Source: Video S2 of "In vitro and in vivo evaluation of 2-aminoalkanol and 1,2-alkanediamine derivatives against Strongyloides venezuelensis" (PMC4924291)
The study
The authors test synthetic sphingosine-related compounds (aminoalcohols and diamines) on infective third-stage larvae (L3) of the parasitic nematode S. venezuelensis in culture, on mouse macrophages for toxicity, and in infected mice.

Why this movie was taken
It is part of the larval motility record for aminoalcohol 4 (2-(ethylamino)hexadecan-1-ol), here at 48 h after treatment; companion videos show 24 and 72 h. About 100 L3 per well were kept at 28 °C and filmed with an inverted light microscope and digital camera after 2 min of stimulation with natural light. No stain or fluorescent marker is described. Printed labels name the condition: the movie opens on an untreated clip and ends on a 350 µM clip. The assay used 1, 10, 35, 70 and 350 µM; which doses appear in between is not stated. Clips are probably shown one after another, so a label change means different larvae. No clock or scale bar is visible in the two frames checked; playback speed is not stated.

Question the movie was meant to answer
Does larval movement at 48 h differ between untreated larvae and larvae given aminoalcohol 4, and does it depend on dose?

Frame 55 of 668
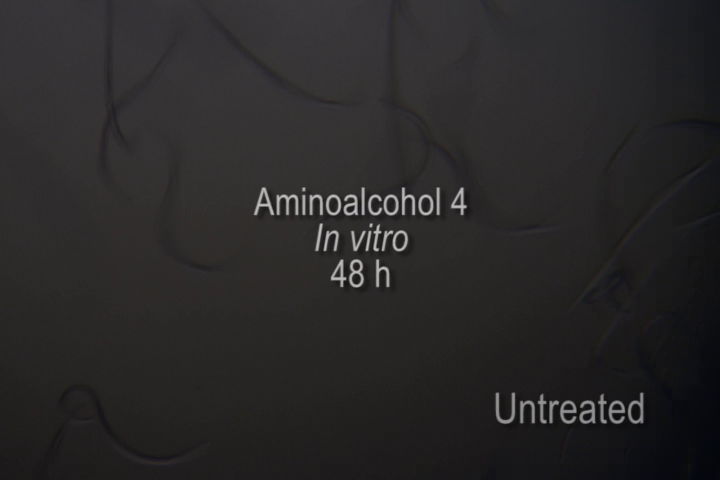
These slender bodies are infective third-stage larvae of *Strongyloides venezuelensis*, the non-feeding, skin-penetrating stage that lives on stored reserves until it finds a rodent host. In nematodes generally, a larva moves by pitting longitudinal body-wall muscle against pressurised body fluid inside an elastic cuticle. Motor neurons, excitatory cholinergic and inhibitory GABAergic, contract one side while relaxing the other, so bends travel along the body. Movement therefore reports on nerve, muscle, energy supply and membranes together, and cannot by itself say which has failed.

Aminoalcohol 4 is a sphingosine-like amphiphile, with an amino-alcohol head on a 16-carbon chain. It could plausibly insert into membranes or disturb sphingolipid metabolism, but this assay tests only whether larvae still move after 48 h, and at which dose.

The untreated larvae set the baseline. Unstained, and outlined only by refraction in a dim title frame, they hold varied postures: some form smooth arcs, one is thrown into a tight loop that runs into an opposite bend, and several cross one another. Such deep, alternating curves suit larvae with working muscle and a flexible, pressurised body, and none looks obviously collapsed. One still cannot show motility, though, since a paralysed worm can also be bent; the following frames must show whether these bends travel.

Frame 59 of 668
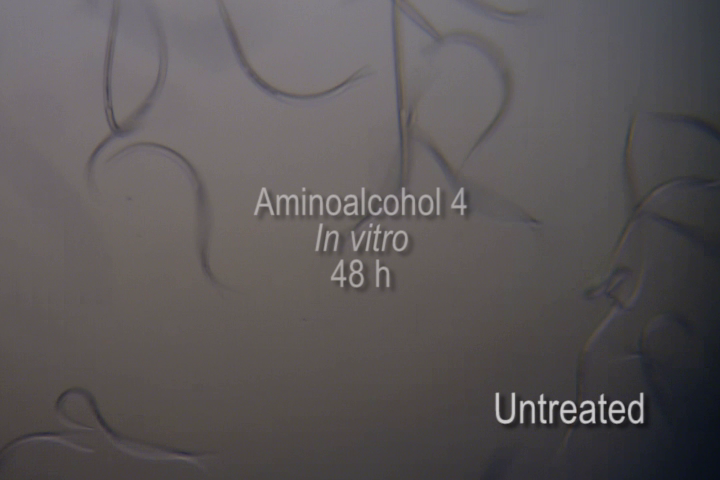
The untreated larvae are actively bending, which answers the question left by the first still: their curves are not fixed postures. The free larva beside the crossed pair shows it best. It begins as a hook curved one way, passes through an S, and ends as a broad arch curved the opposite way. That order fits a new bend growing at one end and displacing the old one along the body, as expected when muscle on opposite sides contracts in turn. Head and tail cannot be told apart here, so the wave's direction relative to the head is unknown.

Passive flow is unlikely, because neighbours change differently: one nearly straight larva curls into an arc, while the looped larva keeps its loop as its other half flattens. At 48 h without drug, neuromuscular drive, energy supply and body pressure therefore still support undulation. The larvae were light-stimulated before filming, so some of this vigour may be evoked, and the unknown playback speed prevents a beat rate.

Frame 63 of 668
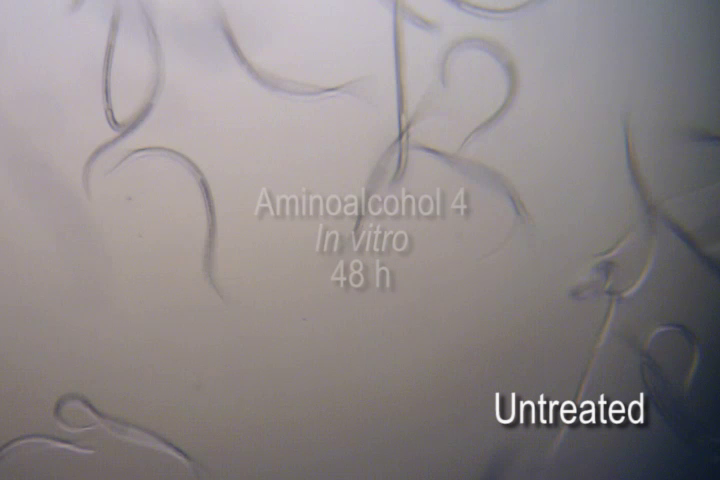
The untreated larvae keep undulating, and the bend in the free larva beside the crossed pair now seems to travel. Its arch reaches further along the body, leaving the opposite bend nearer the far tip, which supports a propagating wave over a body flexing in place. Near the centre, a larva that was nearly straight curls its free end under, while its neighbour draws one end into a deep hook. On the far side, a kinked larva straightens beside a tangle that stays coiled.

Some body regions are therefore shortening on one side as others relax, out of step between neighbours, as expected if each larva generates its own rhythm. Bodies lying across one another may also push or restrain each other, so the tangle's persistence need not mean weakness. Nearly all the change comes in one early jump, followed by near-stillness in every larva; this is probably uneven frame capture or repeated frames, not a shared pause.

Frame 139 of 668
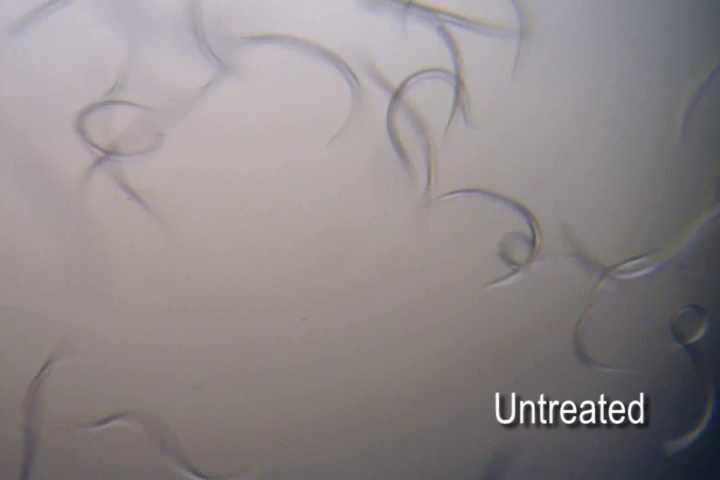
The untreated larvae keep reversing their bends through the whole interval, so the baseline is sustained swimming and not a brief response. The larva nearest the central group changes from a U to an arch, back to a U, then to another arch and an S. This repetition fits body-wall muscle contracting alternately on opposite sides, with enough energy reserve to keep cycling. Even so, it makes only a modest net shift, toward the tangle. Nematodes in liquid commonly thrash with little progress, probably because the fluid gives the body little grip.

Larvae at the lower edge and in the left-hand group also straighten and recurve. In the tangle, one larva carries a tight loop that looks like a short dark band for much of the interval, then tips over to show a small ring, briefly turns edge-on and shows the ring again. The loop is therefore rolling and not uncoiling: the body keeps its curl while active neighbours, or its own free part, turn it. Crossings make some identities uncertain, and widely spaced views may miss whole beats.

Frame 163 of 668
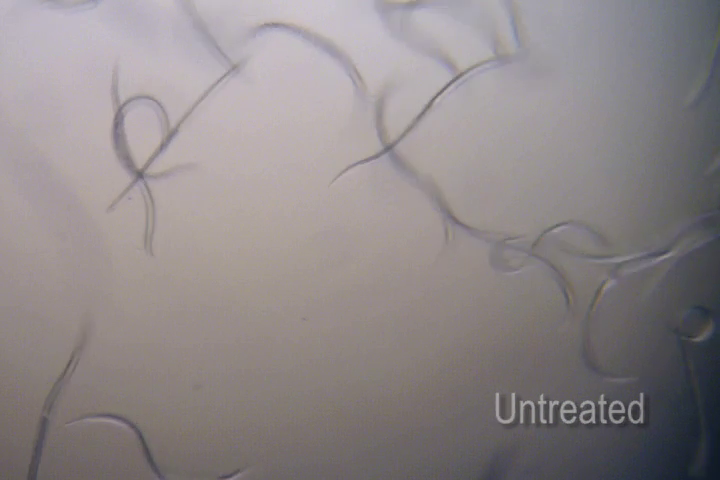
The untreated larvae are still undulating strongly as their label fades, probably closing the baseline clip, with no sign of fatigue in the group. The larva above and to the left of the central pair runs almost a full cycle: its arch gives way to an S, then straightens and arches again. Muscle on one side must therefore relax and re-contract, so the rhythm is still being renewed. In the pair, a deep hook sweeps across a straighter neighbour and appears to open into a shallow S, although their crossing makes identities uncertain.

The ringed larva beside the tangle is more telling. Its ring persists while its free part reverses from an arch to the opposite curve, then loses much of that bend. This supports local control of curvature along the body, and shows that a lasting coil is not evidence of paralysis. For treated larvae, failure to reverse bends will be a better sign of impairment than posture alone.

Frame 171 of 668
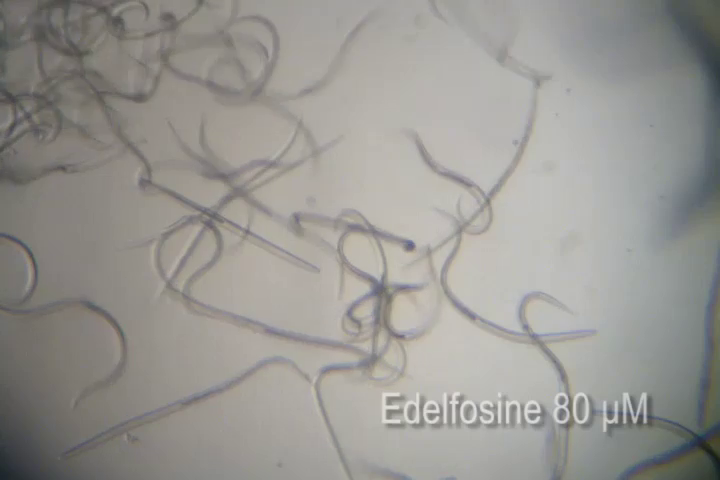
The untreated larvae bend until the clip ends: in the left-hand group, a straight larva bows and a closed loop opens into separate arcs, while one larva of the central pair swings from nearly straight into a deep U.

The clip then cuts to different larvae in edelfosine at 80 µM, so the contrast is between populations, not a drug response unfolding. Edelfosine is a synthetic ether-linked lysophospholipid; in tumour cells it inserts into membranes and disturbs lipid rafts and signalling. It is probably the reference drug here, sharing a lipid-like, membrane-active character with aminoalcohol 4.

These larvae mix smooth hooks and coils with rod-straight stretches and a few abrupt bends. Straight bodies could reflect lost muscle drive, and angular bends weakened internal pressure or body wall, but overlap and bending out of the focal plane can also produce them. Many larvae still have clear outlines, arguing against wholesale disintegration. This single view cannot show paralysis; failure to reverse bends would.

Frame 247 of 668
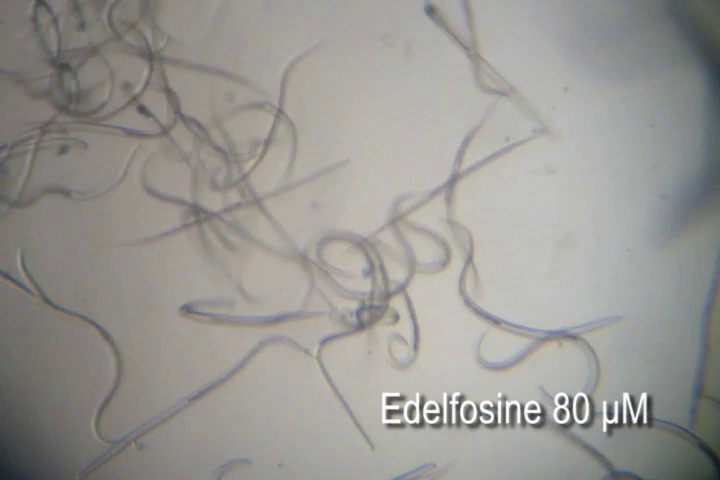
Many edelfosine-treated larvae are still swimming, so 80 µM has not abolished motility in this group. The free larva at lower left shows it best: its free end swings from an arch into a hook of the opposite sense, sweeps out, arches back and then forms an S. This reversal requires muscle on both sides to contract and relax, so neural drive, energy supply and body pressure persist in this larva. At lower right another hook broadens and recurves, while larvae in the central knot coil and regroup.

The response is uneven, however. The long larva with a bent end below the knot keeps almost the same shape and place, and a rod-straight body left of centre barely flexes. These may be paralysed or dead, but quiescence or, for the former, anchoring by the knot is possible. The sharp corner at upper right is a contact and not a kink: a larva reaching out of the knot rests its end against a pale, straight body, swings, reverses its shallow bow and straightens against it again. It is either flexing or being pulled by the knot. Straight postures therefore mark, at most, a subset; without counts, partial impairment remains unproven.

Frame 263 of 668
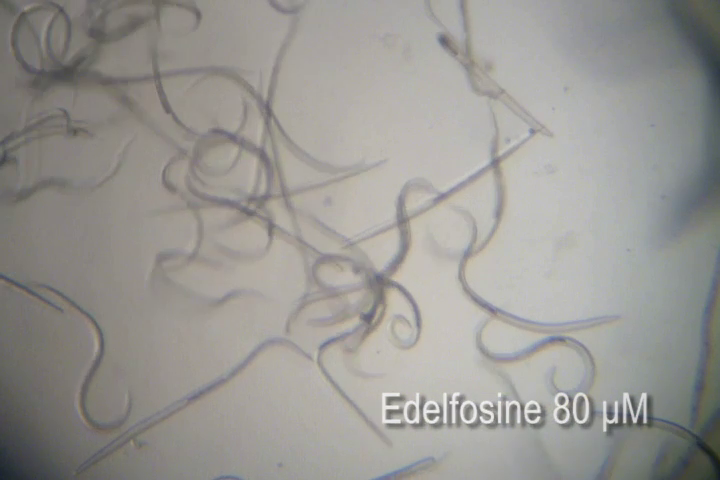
Edelfosine-treated larvae keep renewing their bends. At lower left, the free larva's S deepens as its far end curls into a hook, so one side of its muscle is shortening there. Near the centre, a hooked larva separates from the knot and reshapes into an open curve, while beside the knot a looped body unwinds into an S and bodies to the upper left gather into a ring. Continued bending in several larvae makes drift alone an unlikely cause.

The non-bending subset also persists. The long larva below the knot holds its shape though its neighbours have loosened, making anchoring a weaker explanation. The rod left of centre shifts and tilts without curving, probably pushed by moving larvae.

At upper right, the larva from the knot now lies almost straight with its end against the pale body. That glassy stretch could be an emptied cuticle or lost contents. It could also be normal anatomy, because the slender pharynx fills about half the length of an *S. venezuelensis* L3 (PMC8318392) and probably looks paler than the granular intestine. Focus could add to the effect.

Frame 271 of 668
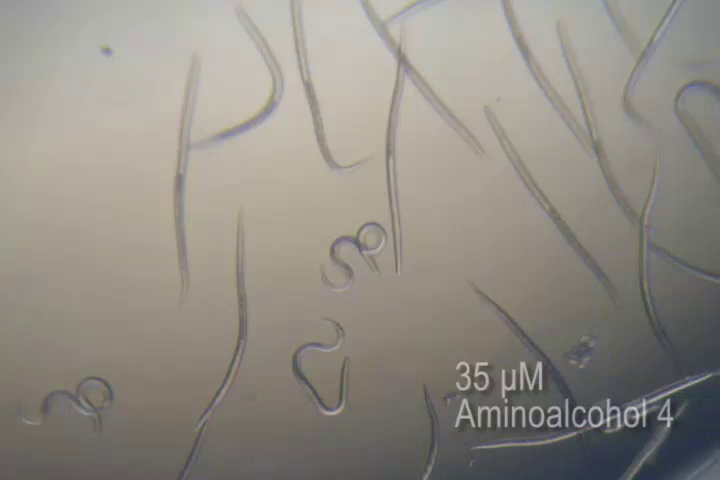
Most larvae in 35 µM aminoalcohol 4 lie straight or only gently bowed, unlike the deeply curved untreated group; the clip has cut to a different population, so no onset is seen. Near-straight bodies would fit loss of opposing muscle contraction, leaving the elastic cuticle and remaining body pressure to set the shape, but quiet living larvae can also lie straight. A minority differs: three larvae form tight S-bends or rings, so either they still drive muscle or they have stiffened in contraction. Only later frames can separate these.

Many straight larvae keep smooth outlines, with a paler stretch meeting a darker one near mid-body. The pharynx of an *S. venezuelensis* L3 takes up about half the body (PMC8318392), so this is probably the pharynx–intestine junction, which argues against gross loss of contents.

Before the cut, edelfosine-treated larvae still flexed around the knot, while the long larva below it held its shape.

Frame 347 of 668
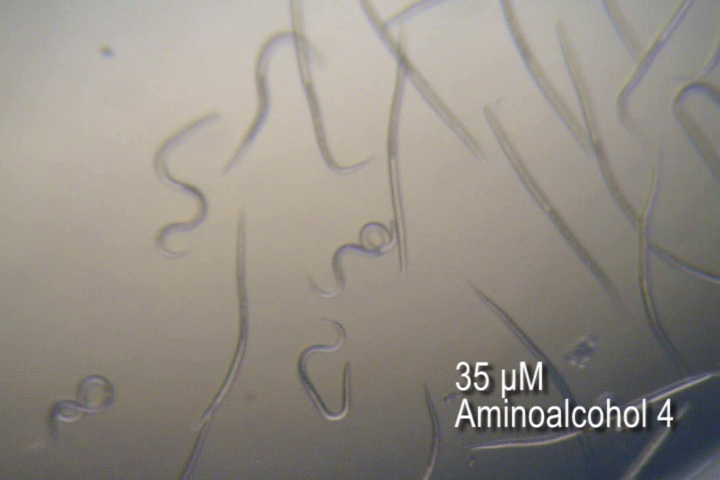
At 35 µM at least some larvae still have working nerve and muscle, because one straight body comes alive. Near the upper left, its darker half hooks first. The hook then shifts toward the paler half as opposite bends form on either side, until the whole body is a serpentine. If the paler half holds the pharynx, this wave runs tail to head, as in backward crawling in other nematodes. The larva touching it flattens its old bend and arches the other way at its far end, so it is also probably contracting, not simply dragged.

A straight posture can therefore be reversible quiescence, which weakens my earlier suggestion of lost muscle drive. Two of the ringed larvae slowly reshape their free parts while keeping the ring, and the open looped larva shifts its limbs by about a body width, suggesting weak or restricted contraction over complete rigidity. A curved larva at the far upper edge also moves its free end, while the straight body touching the central ring is only displaced. Most other straight larvae hold their shape despite light stimulation before filming. Overall movement looks sparser than in untreated larvae, but resting, paralysed and dead animals cannot yet be separated.

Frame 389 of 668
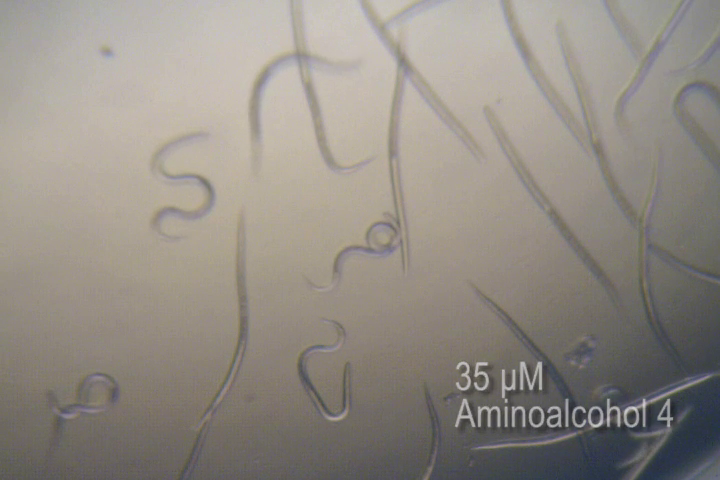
The few active larvae at 35 µM now bend slowly. The serpentine larva draws its existing curves tighter, bringing its ends closer together, but no bend reverses or clearly travels on as the earlier wave did. Muscle still shortens on alternate sides at different points along its body, while the rhythm that moves those bends seems slow or paused. Its neighbour gradually loses the reverse curve in one limb and opens into a broad arch. It has come away from the serpentine larva, and the straight body it now crosses does not move, so nothing nearby could drag it; that strengthens the case for its own contraction.

The lower-left ringed larva rearranges its free part around a persistent ring, and bodies in the lower-right corner and at the far upper edge also shift. The open loop and most straight larvae hold their shapes, yet their outlines stay intact, so immobility without gross rupture fits best. Untreated larvae reversed repeatedly over a comparable stretch, suggesting reduced motility at 35 µM, provided the clips play at similar speeds. The label is fading, so this clip probably ends without separating quiescence from paralysis or death.

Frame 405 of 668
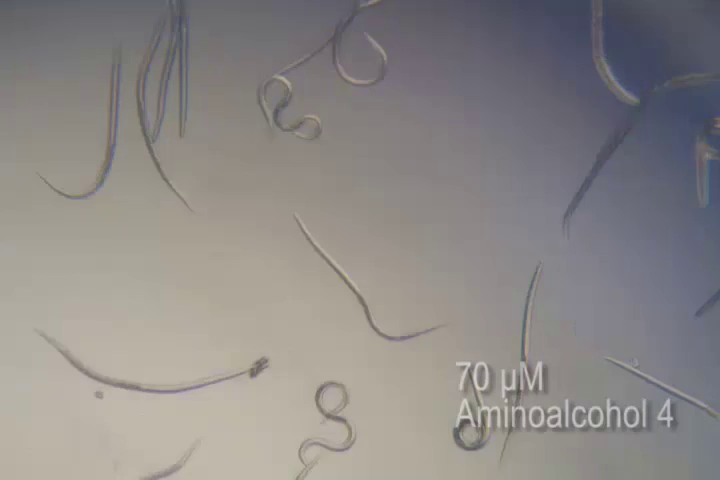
In the last moments at 35 µM, the larva beside the serpentine one is still contracting: the far limb of its arch bends back and its tip turns up, restoring some of the reverse curve it had lost. Its earlier opening was therefore not a final relaxation. The serpentine, ringed and straight larvae barely change over this short stretch, too brief to tell a pause from paralysis.

The clip then cuts to different larvae at 70 µM. Many are straight, gently bowed or J-shaped, while a few hold tight loops and S-bends, much like the mix at 35 µM, so posture alone shows no obvious step with dose. The loops could reflect working muscle or fixed contraction, and the straight bodies quiescence, paralysis or death. Most visible outlines look continuous, and a bowed larva at left keeps distinct dark and pale halves, arguing against gross rupture or loss of contents. Whether bends reverse here will be the real test.

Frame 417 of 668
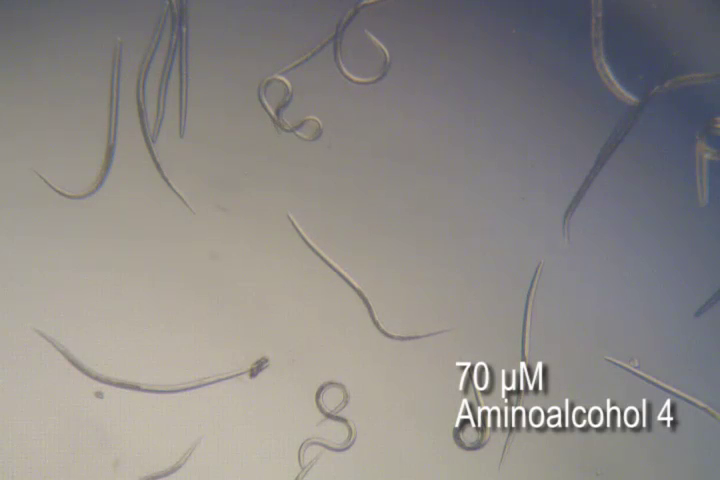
At 70 µM almost all the larvae are motionless over this short stretch, with loops, hooks and straight bodies keeping their shapes. The small exception is the free larva near the centre: its bend opens slightly and its ends move apart, while the bowed larva to its left stays in place. That local change argues against general drift and could be weak muscle activity or slow relaxation of one side, but no bend reverses or travels, so it does not yet demonstrate working undulation. The coiled larva above it shifts only marginally.

Untreated larvae reversed their curves within even shorter stretches, so this stillness suggests reduced motility, provided playback is comparable. It does not yet separate 70 from 35 µM, where a straight larva only later began to undulate. The persistent coils could be sustained contraction or simply posture held without active drive, and the intact outlines still leave quiescence, paralysis and death all possible.

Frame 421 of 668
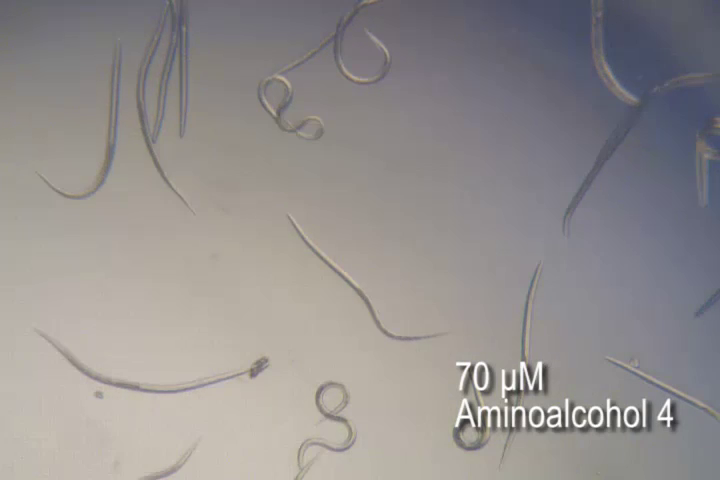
Most larvae at 70 µM stay essentially still: the J-shaped and bowed larvae hold their curves, and the S-shaped coil below keeps its loop. The central free larva is the exception. Its bend goes on opening, and the end segment that had pointed slightly upward now lies nearly level, a further change of about ten degrees in the same direction as before. A steady one-way opening fits slow muscle relaxation or weak contraction on the outer side of the bend; no bend reverses, so it is not yet an undulation. The small terminal loop of the coiled larva above narrows a little at most, too close to frame-to-frame variation to count as contraction.

Tight curves held without renewal could mean sustained contraction, or a body set in that shape after active drive was lost. The interval is very short, and repeated frames made even untreated larvae look still for moments, so this adds little to the case for paralysis. A longer view is needed to show whether any larva at this dose can reverse a bend.

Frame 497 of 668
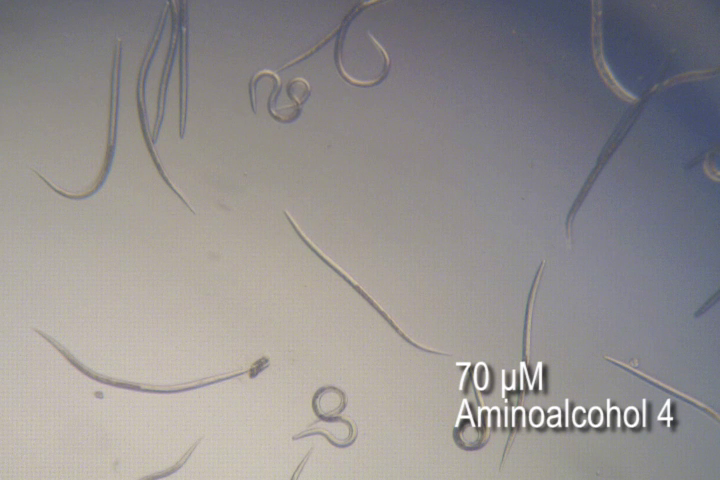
At 70 µM a minority of larvae can still change shape, but slowly. The coiled larva near the centre is the clearest: one end uncrosses from a closed loop into an open hook while its other end winds into a tighter coil. These opposite local changes, sustained across the interval, are hard to explain by drift and probably reflect remaining muscle contraction. The S-shaped coil below keeps its ring but curls its free part, and a larva at the far edge goes from angular to looped.

The central free larva keeps straightening: its end segment swings about thirty degrees further, mostly in the first half of the interval. Its bend shifts toward the tip of the darker half, probably the tail, as the body behind it flattens. That could be a weak head-to-tail wave, but no new bend replaces it, so slow relaxation fits equally well.

The J-shaped, bowed and most straight larvae stay still. Motility therefore looks sluggish and patchy compared with untreated larvae. Over matched ten-frame steps, moving bodies change about half as much area, relative to body area, as at 35 µM, a hint of a dose step that one field per dose cannot establish.

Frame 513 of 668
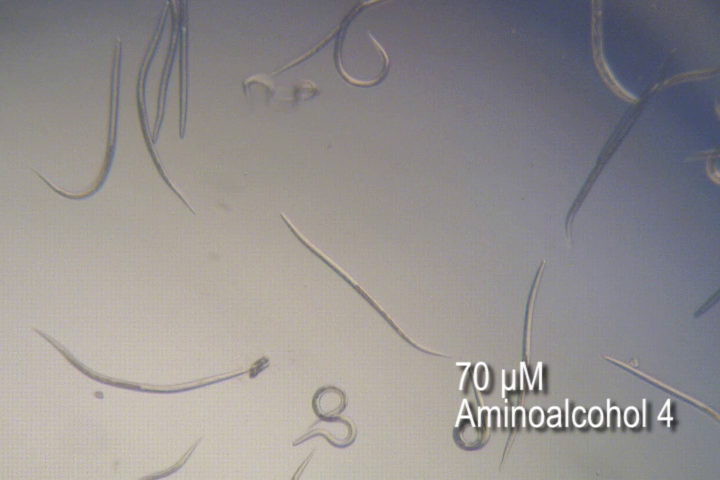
At 70 µM the coiled larva near the centre probably makes a sudden, fast movement. It holds its shape for most of the interval. Then its lower bend smears almost out of view, while faint traces of its arched end and small loop remain, and the larvae around it stay sharp. A jolt or general refocus would have blurred them all, so this larva is probably flexing quickly or rolling out of the focal plane. Video compression may exaggerate the smear, and its new posture cannot yet be read.

If this is a muscle-driven flick, "sluggish" was too simple for this animal: it can still contract fast, but in bursts between long pauses. That would suggest that drive is intermittent while some muscle still works. The looped larva at the far edge also rearranges. The central free larva shifts its pale end slightly, without a new bend, and the J-shaped, bowed and S-shaped larvae stay still, so activity remains confined to a minority.

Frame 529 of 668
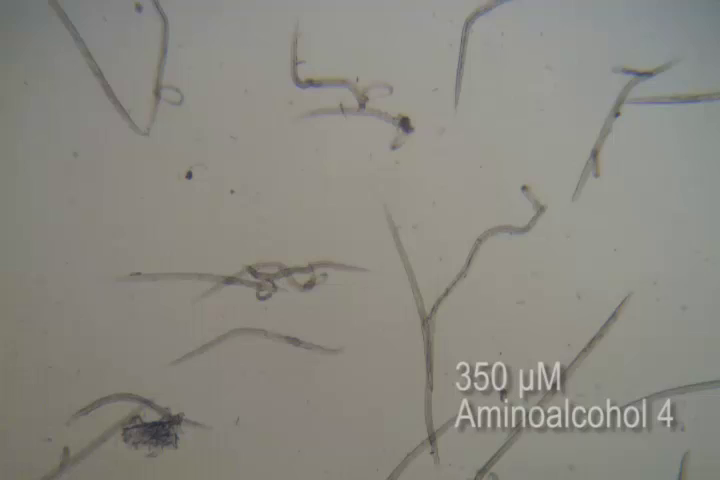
At 70 µM the coiled larva's smear resolves into two narrow ellipses joined by a wavy stretch, lying where its arched end and small loop had been, while its neighbours stay in place. Those ellipses look like the same loops seen edge-on, so the larva has probably rolled onto its side, keeping much of its coil. Because nothing nearby moves, its own muscle is the likeliest driver of this sudden turn. It then holds still as the clip ends, consistent with brief bursts between pauses.

The clip cuts to different larvae at 350 µM, whose bodies look physically damaged. Many have abrupt corners and uneven outlines, and the pale–dark internal boundary is hard to find. Angular folding suggests lost body pressure or a weakened body wall. Small side loops on several bodies could be extruded tissue, detached cuticle or clinging debris; the dark clump could be debris or precipitated compound. Illumination differs, so dullness alone is weak evidence, but the kinks suggest structural failure beyond the inactivity at lower doses, perhaps from membrane disruption. Whether any larva still moves remains to be seen.

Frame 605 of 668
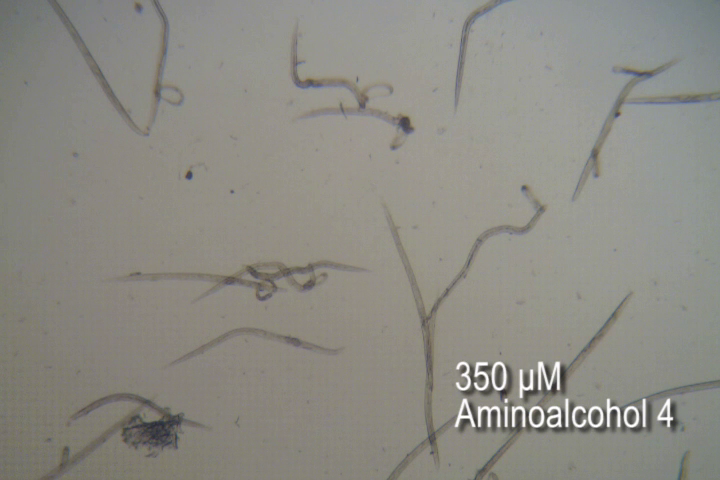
At 350 µM no larva visibly moves: every fold, straight body and side loop keeps its shape across a stretch about as long as those in which at least one larva bent at 35 and 70 µM. Even the entangled group between the straight bodies stays fixed, and no tip flexes. With the damaged outlines, this fits death or irreversible paralysis better than quiescence, and gives the clearest dose step so far. The settled particles are just as still, but background noise keeps fluctuating as in the other clips, so this is probably a live recording and not a frozen image. No viability stain confirms death.

The side loops, now clearer, look tubular and joined to the bodies, which favours extruded tissue or lifted cuticle over clinging debris. A breached body wall would release the internal pressure that muscle works against, so bending would fail even if some muscle survived. The lipid-like compound probably disrupts membranes at this dose, but the order of muscle failure and body-wall damage is not shown.

